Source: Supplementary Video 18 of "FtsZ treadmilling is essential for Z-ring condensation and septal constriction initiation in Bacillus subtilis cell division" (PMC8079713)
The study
The authors image division proteins in live B. subtilis and perturb FtsZ with drugs and a mutant, to ask what FtsZ treadmilling (filaments growing at one end and shrinking at the other) does at each stage of division. FtsZ forms the Z-ring at mid-cell.

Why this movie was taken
It is the genetic perturbation. Strain SH131 makes FtsZ-GFP from the native locus (the only signal, shown in grey) and also the unlabelled mutant FtsZ(D213A), induced with 10 µM IPTG. The equivalent E. coli mutant has greatly reduced GTPase activity, and D213A was earlier reported to slow treadmilling. Growth is slow (poor medium, 30 °C), to compare with the FtsZ-GFP strain without the mutant. Rod-shaped cells lie flat, so rings are seen from the side. Single panel; the clock runs 00:00 to 02:17, read as h:min (138 frames, about 1 per min). Scale bar 5 µm.

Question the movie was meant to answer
How do Z-rings form, change shape and behave over time when GTPase-deficient FtsZ is expressed, and do the cells divide?

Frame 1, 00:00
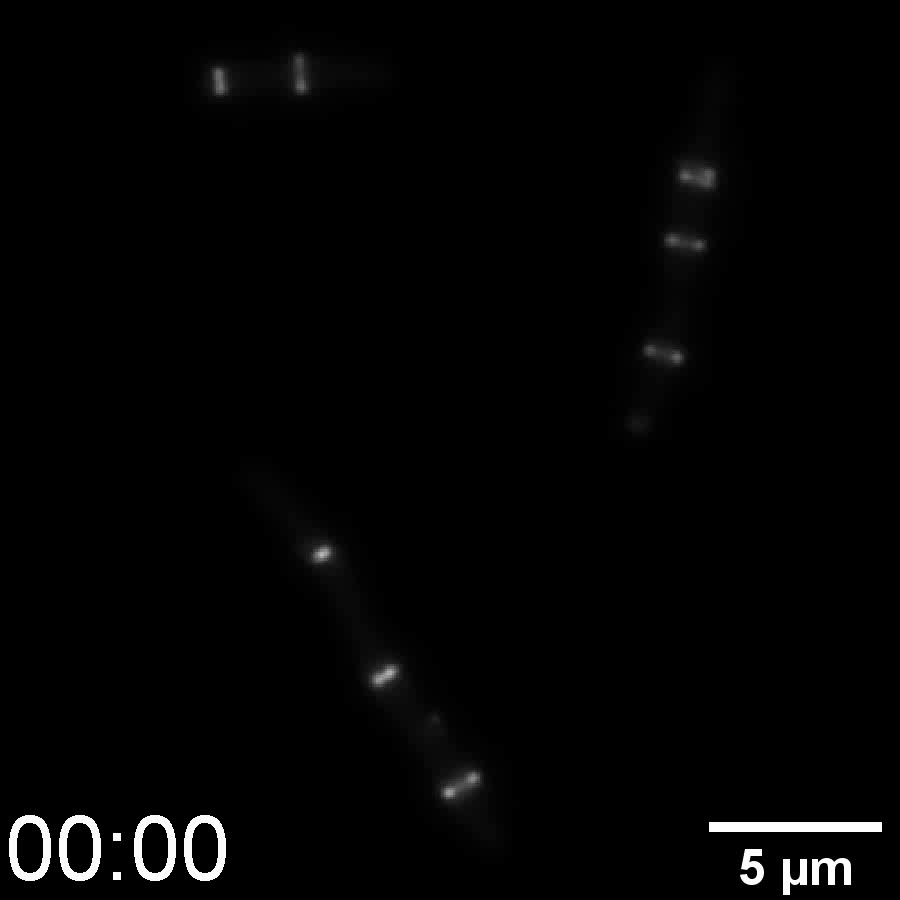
FtsZ, the bacterial tubulin homologue, polymerises with GTP into short filaments that the membrane anchors FtsA and SepF hold against the inside of the cell membrane. GTP hydrolysis lets these filaments shrink at one end while growing at the other. In wild-type B. subtilis, this treadmilling helps scattered filaments condense into a mid-cell Z-ring, which recruits the enzymes that build the septum inward; the ring narrows as the septum closes. Here FtsZ(D213A) should co-assemble with FtsZ-GFP and slow that turnover. Only FtsZ-GFP is visible, so the mutant's presence in each ring is inferred.

Despite the mutant, the cells already hold compact rings, spaced along what are probably chains of cells. Wide rings about 1 µm across appear as bars with two bright ends, where the line of sight runs along the ring's curve. In the lower chain, one ring is full width, the next narrower and the third nearly a point, suggesting early, middle and late constriction, though one frame cannot show movement. One ring in the right-hand chain is broader along the cell axis and uneven, perhaps incompletely condensed. Faint spots, one near a cell end, could be new assemblies or remnants of finished divisions. The cytoplasm is dim, so much of the FtsZ-GFP is in rings.

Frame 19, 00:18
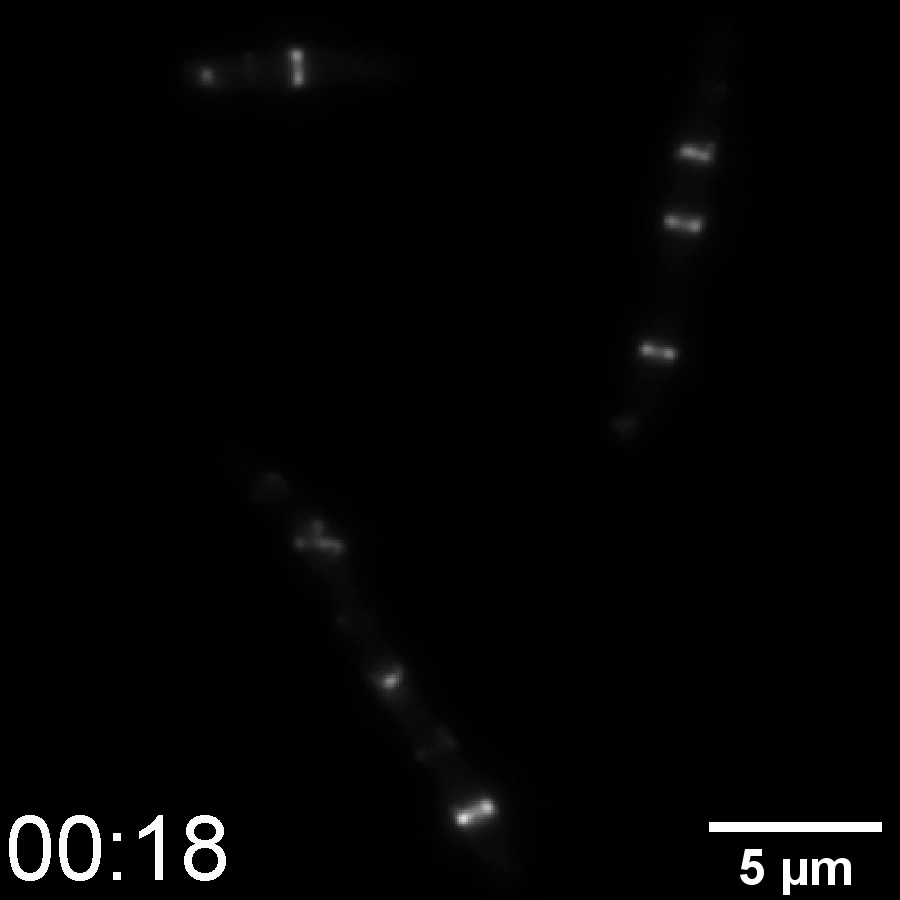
Despite the mutant, Z-rings still constrict, and a finishing ring releases FtsZ for new assemblies. In the lower chain, the near-point ring loosens by 00:03 into a spot with arms, then into irregular strands about 1.2 µm across beside the old division site. FtsZ is probably leaving a closing septum and repolymerising on the membrane of the new poles, although septum closure itself is not visible. The next ring shrinks to nearly a point, so it was indeed constricting. The outer ring in the upper-left chain shrinks too, but it lies close to the visible end of its cell. It may therefore be FtsZ clearing from a pole rather than closing a mid-cell septum; in wild-type B. subtilis, FtsZ stays briefly at new poles after division (PMC7078482).

Faint patches come and go midway between rings, probably nascent assemblies that have not yet condensed; the earlier spot in the lower chain now looks more like one of these than a remnant. The lowest ring brightens with little narrowing, suggesting recruitment before most of its constriction. The broad ring in the right-hand chain tightens but stays uneven. Spacing between several rings grows, so the cells are still elongating.

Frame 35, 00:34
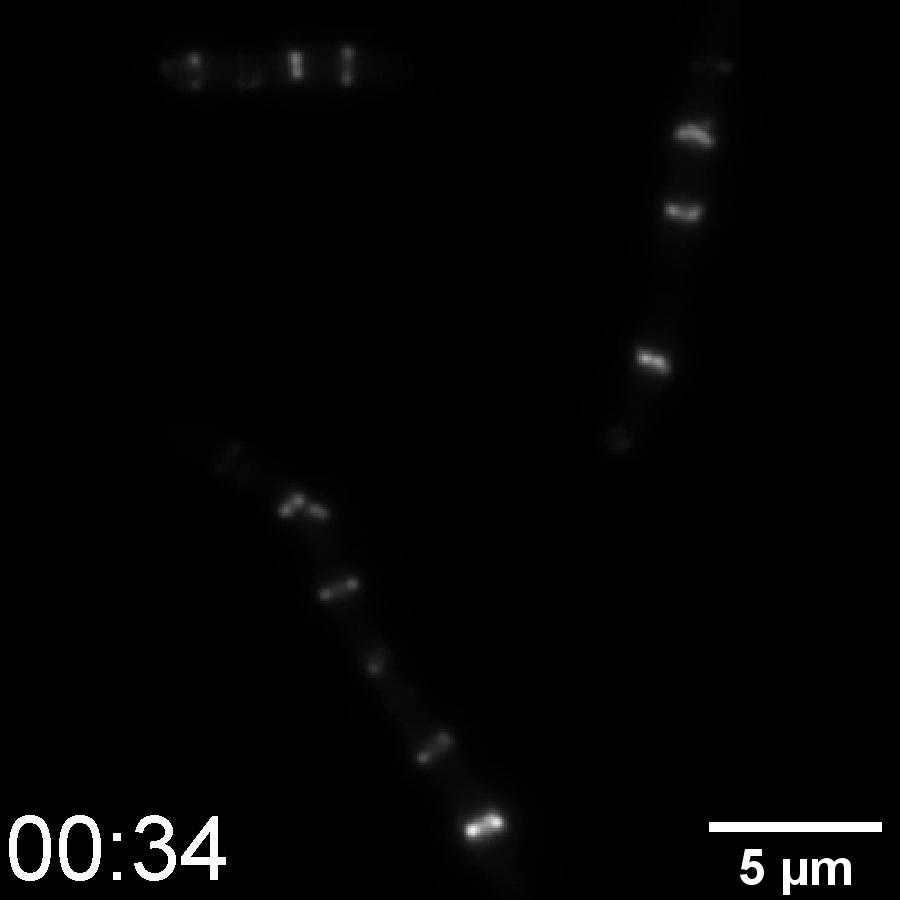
As the second constricting ring in the lower chain finishes, FtsZ moves into a new generation of Z-rings. The near-point ring dims and breaks into faint spots by about 00:29. Meanwhile, faint patches on either side tighten into bars with bright ends, each roughly midway between neighbouring division sites, so probably at the middle of each new cell. One condenses in under 10 minutes, so the mutant has not blocked condensation. The released subunits probably feed these rings, though new synthesis could contribute.

In the upper-left chain, the outer ring also disperses and a two-spot band appears nearby. A new ring forms beyond the main ring while that one is still narrowing, so assembly need not wait for division to finish.

Condensation is uneven: the strands at the first division site persist as a brighter, misaligned chevron rather than dispersing, perhaps because mutant-containing filaments turn over slowly. The right-hand chain's broad ring bows, while its neighbours narrow little as the cells elongate.

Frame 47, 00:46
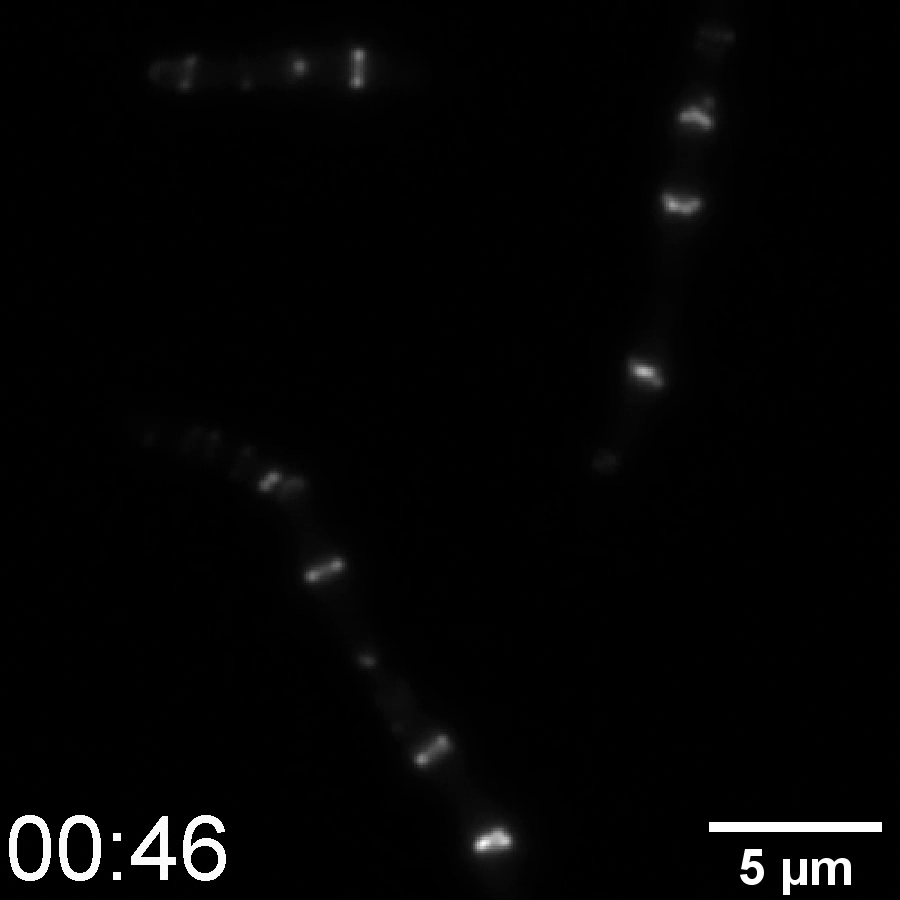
One more division nears completion: the main ring in the upper-left chain narrows from a bar about 0.7 µm across to a dimming point in about 12 minutes, so mutant-containing rings can still drive fairly quick constriction. The full-width ring beyond it stays wide but brightens, probably recruiting FtsZ, some of it perhaps freed from its closing neighbour.

In the lower chain, the two new rings become crisper, while the old site between them keeps a faint spot. FtsZ release there is therefore slower than my last note implied, unless subunits are reassembling at a new pole. The chevron loses one arm, which fades into patches, and faint spots spread toward that end of the chain; this looks like delayed disassembly and redistribution.

The right-hand chain's two upper rings stay bowed and wide. The third concentrates signal toward its centre, possibly early constriction or tilt. The widening gap below the second ring shows that the cells there keep elongating. It does not show that division lags, because a septum that closed earlier would carry no FtsZ and go unseen.

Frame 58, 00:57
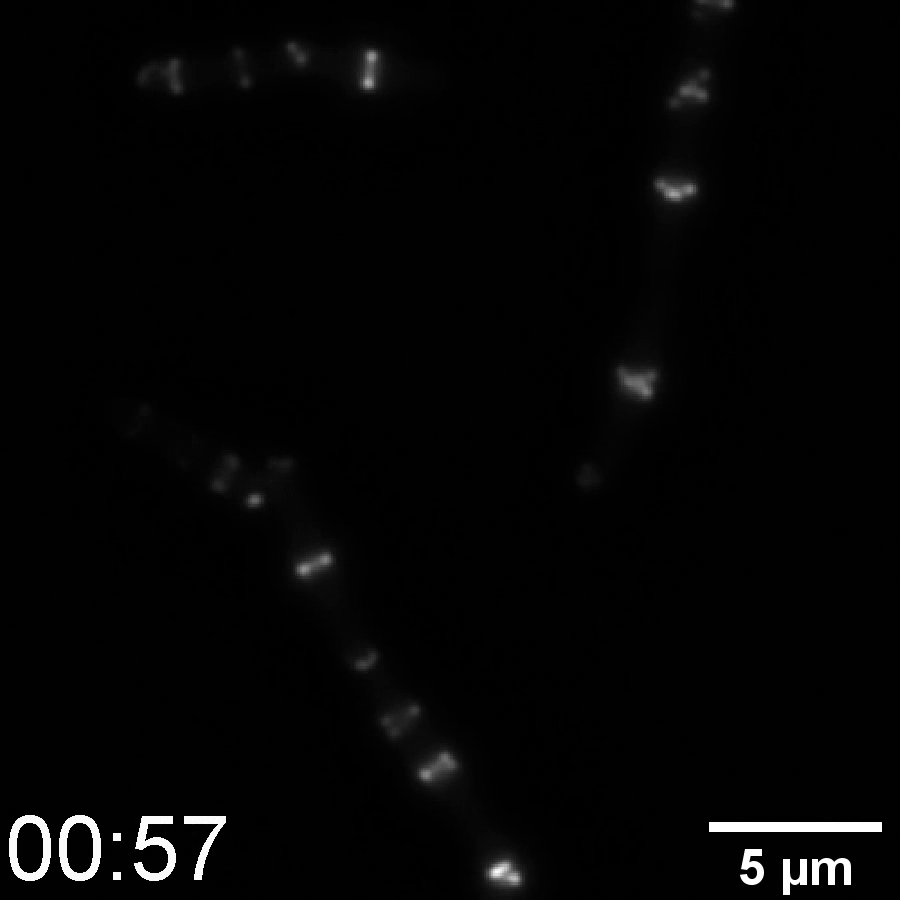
FtsZ(D213A) now appears to disturb ring organisation more than ring formation. In the right-hand chain, the third ring spreads from a compact bar into a full-width X- or Y-shaped cluster and the uppermost bright ring breaks into clumps. The third ring's central signal was therefore probably not constriction. Slow filament turnover could keep misaligned bundles from being sorted into one plane, though tilt may contribute.

In the lower chain, the outer cell shifts abruptly sideways at the chevron site between 00:55 and 00:57, so its bright spot and the fainter patch part. They probably lie at new poles on either side of a completed septum. At the second old site, FtsZ opens into a crescent, also consistent with a new pole.

The upper-left ring's near-point likewise reopens into two oblique spots by about 00:52. FtsZ condenses into a faint band between the lower crescent and a still-wide ring, so that cell assembles another ring before finishing the first. The lowest ring narrows from about 1.0 to 0.7 µm since 00:46 while losing little of its signal, so it is constricting, even as it thickens along the cell axis.

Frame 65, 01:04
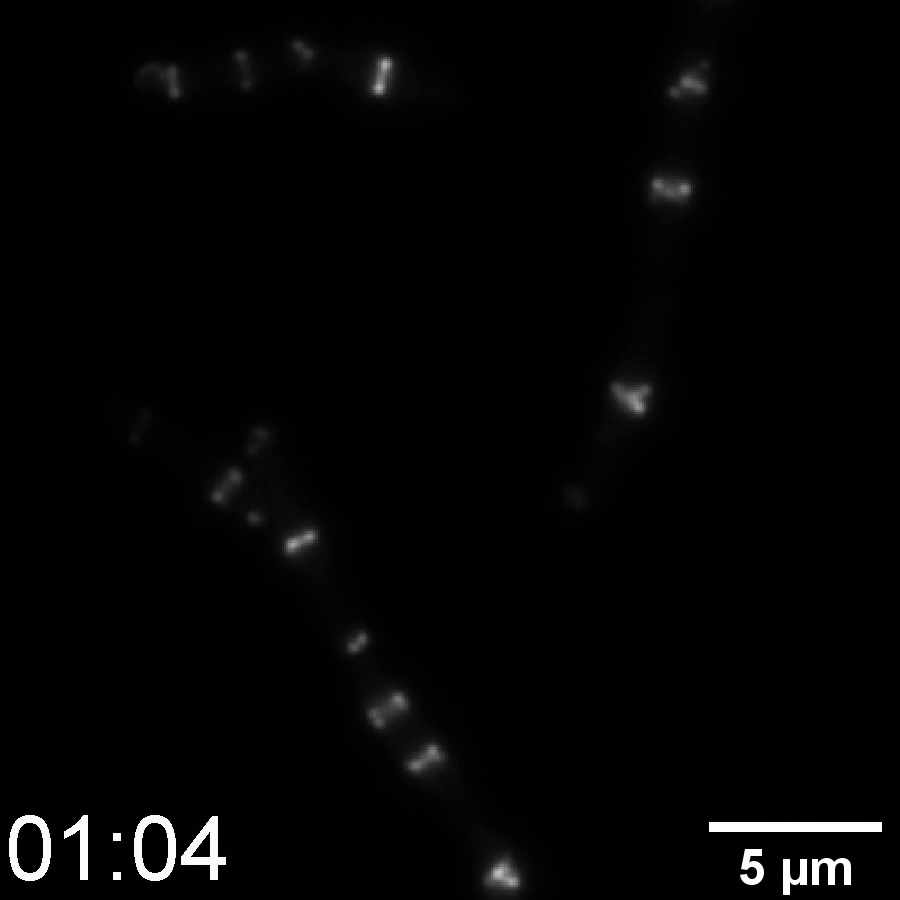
Constriction and new ring assembly continue together despite FtsZ(D213A), and the first old division site in the lower chain now shows real separation. The fading spot travels with the outer cell's new ring and the patch with the rest of the chain; their separation grows from about 1.3 to 2.3 µm, strongly supporting two poles beyond a completed septum. As the polar spot dims, the outer cell's band tightens into a two-ended ring, perhaps using recycled subunits.

The next ring narrows slightly, from about 0.9 to 0.7 µm between its bright ends, suggesting early constriction. The crescent gathers into a short bar about 0.4 µm across, probably FtsZ reassembling at a pole, although incomplete septum closure remains possible. The neighbouring band brightens but stays broad.

The lowest cluster splays into a triangle along the cell axis, yet across the cell it holds at about 0.65 µm and dims. It is therefore probably still a constricting ring, but a loosely condensed one. In the right-hand chain, one bowed ring straightens while the Y-shaped one persists, so misalignment is sometimes corrected. The gap between them still grows.

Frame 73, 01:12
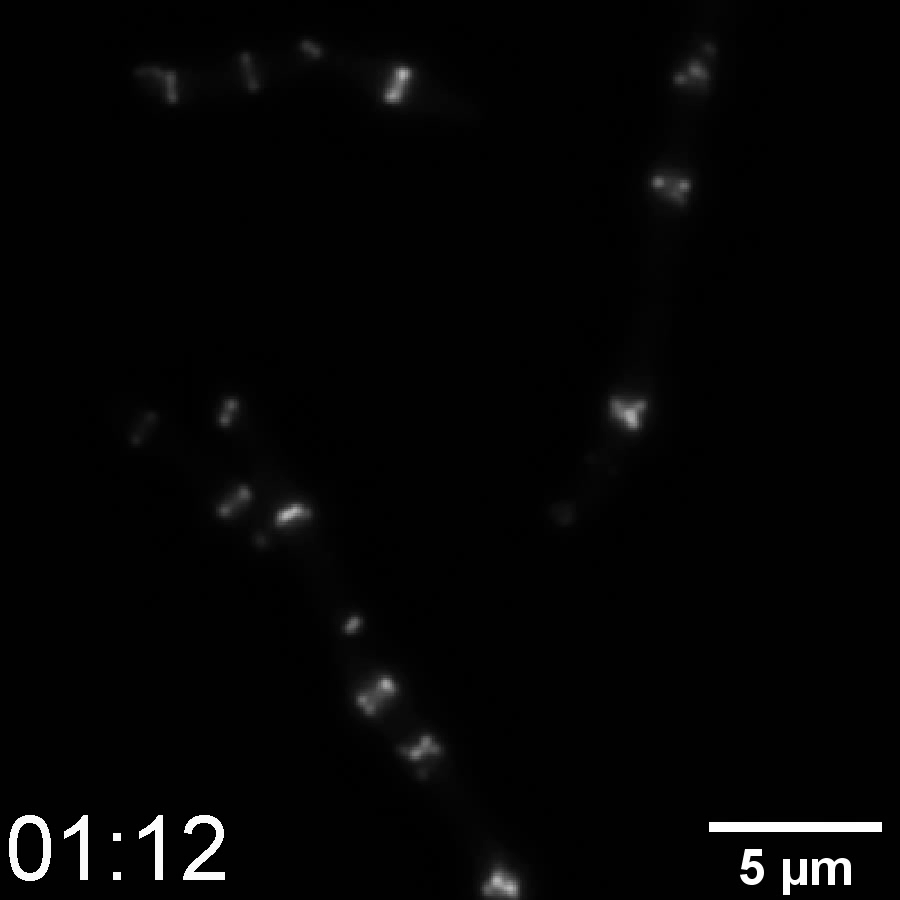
The two daughters of the first division in the lower chain now slide past each other, confirming that they have separated: the polar spot and the patch move from about 2.3 to 3.8 µm apart, and neighbouring rings come to lie nearly side by side. The patch meanwhile condenses into a small two-spot bar about 0.5 µm across. FtsZ is therefore reassembling near a new pole rather than simply clearing from it.

At the second site, the short bar contracts to nearly a point and dims, consistent with either final septum closure or disassembly of a polar remnant.

Established rings lose alignment while the cells keep elongating. The next ring bows without narrowing, weakening my early-constriction reading. The wide ring beyond the broad band splays into an X with a faint satellite, and the straightened right-hand ring grows an arm again, so its correction was temporary. Slow turnover by FtsZ(D213A) probably lets stray bundles persist, though tilt could exaggerate their shapes. The gap below that ring reaches about 6.6 µm, with no stable new ring inside it.

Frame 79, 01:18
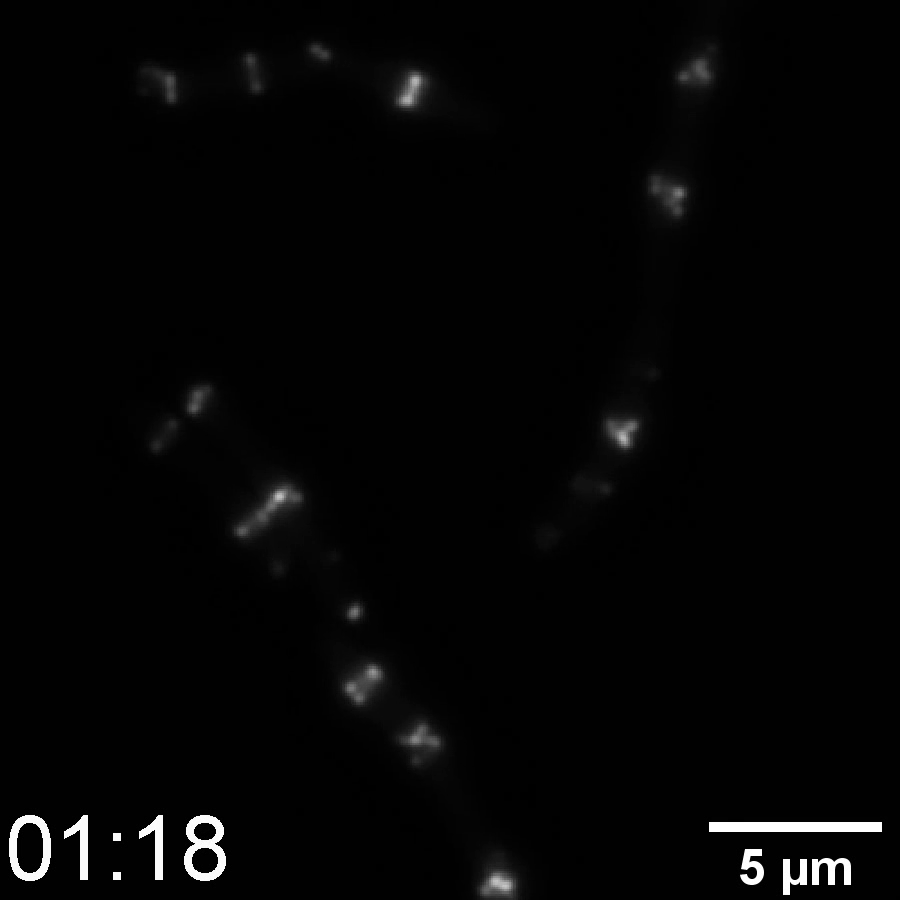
FtsZ is starting a new assembly in the right-hand chain while older mutant-containing clusters remain unresolved. Beyond the Y-shaped cluster, scattered faint FtsZ draws into a dim transverse band about 1 µm across by 01:16, probably an early Z-ring, while the spot near that end stays diffuse. The Y-shaped cluster becomes a little more compact, but the ring above it spreads along the cell axis. Coalescence and misalignment thus coexist, as expected if slow turnover hinders sorting of filaments. The gap between these two rings reaches about 7 µm and holds only a faint spot.

In the lower chain, the separated daughters keep sliding, carrying their polar markers from about 3.8 to 5.4 µm apart. Two rings in neighbouring cells therefore line up as one apparent 2 µm bar; this is not ring fusion. The outer cell's polar spot fades, whereas FtsZ at the opposite pole persists as a hooked cluster. At the second old site, the near-point lingers, so final release is slow. The broad band and X-shaped cluster beyond it show no clear constriction.

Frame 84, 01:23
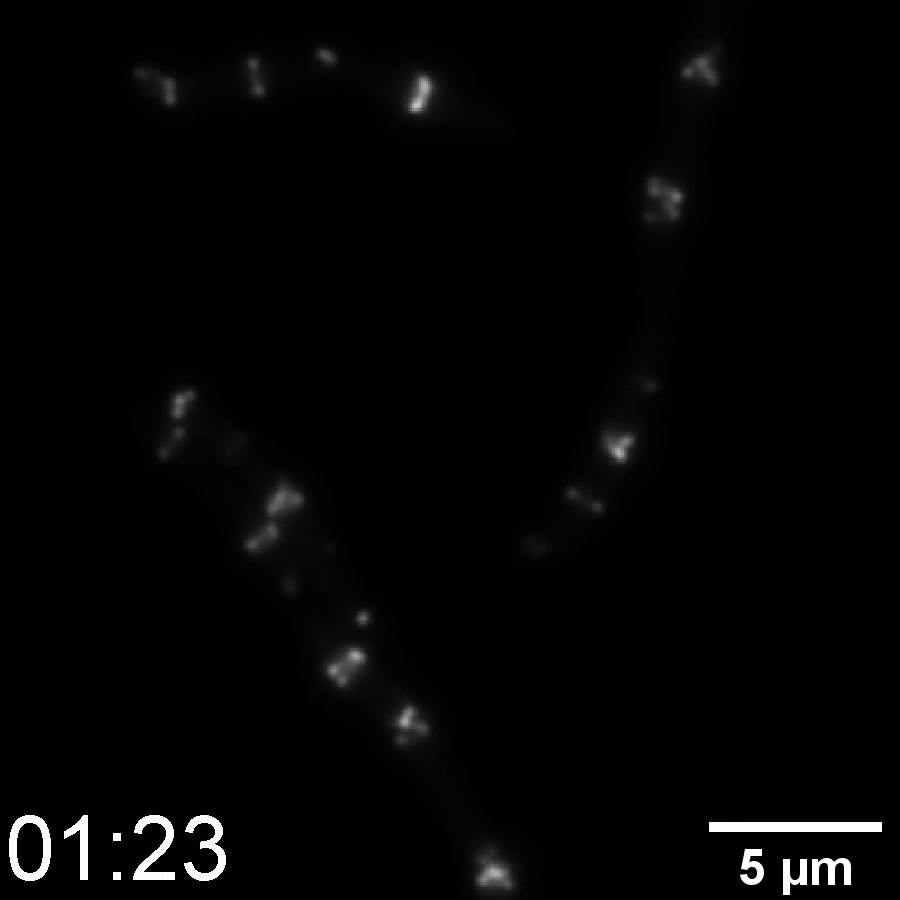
The second division in the lower chain now appears complete. Its near-point FtsZ spot and the broad band in the next cell shift in opposite directions, shortening the distance between them from about 2.1 to 1.5 µm as the cells begin to slip past each other. The lingering spot is therefore more likely a slowly dissolving polar remnant than a septum still closing. At the first site, the sliding daughters carry their polar markers to about 6.1 µm apart. The apparent 2 µm bar separates into a triangular cluster and a shorter bar, confirming two rings in neighbouring cells.

FtsZ assembly also continues: the dim band below the Y-shaped cluster sharpens into a two-ended ring about 0.9 µm across. A faint patch appears roughly midway between the hooked cluster and the triangular one, possibly a nascent ring. Despite the mutant, these filaments can still coalesce. Older assemblies remain disordered, with the second right-hand ring spread along the cell axis, and the bright upper-left ring has not visibly constricted.

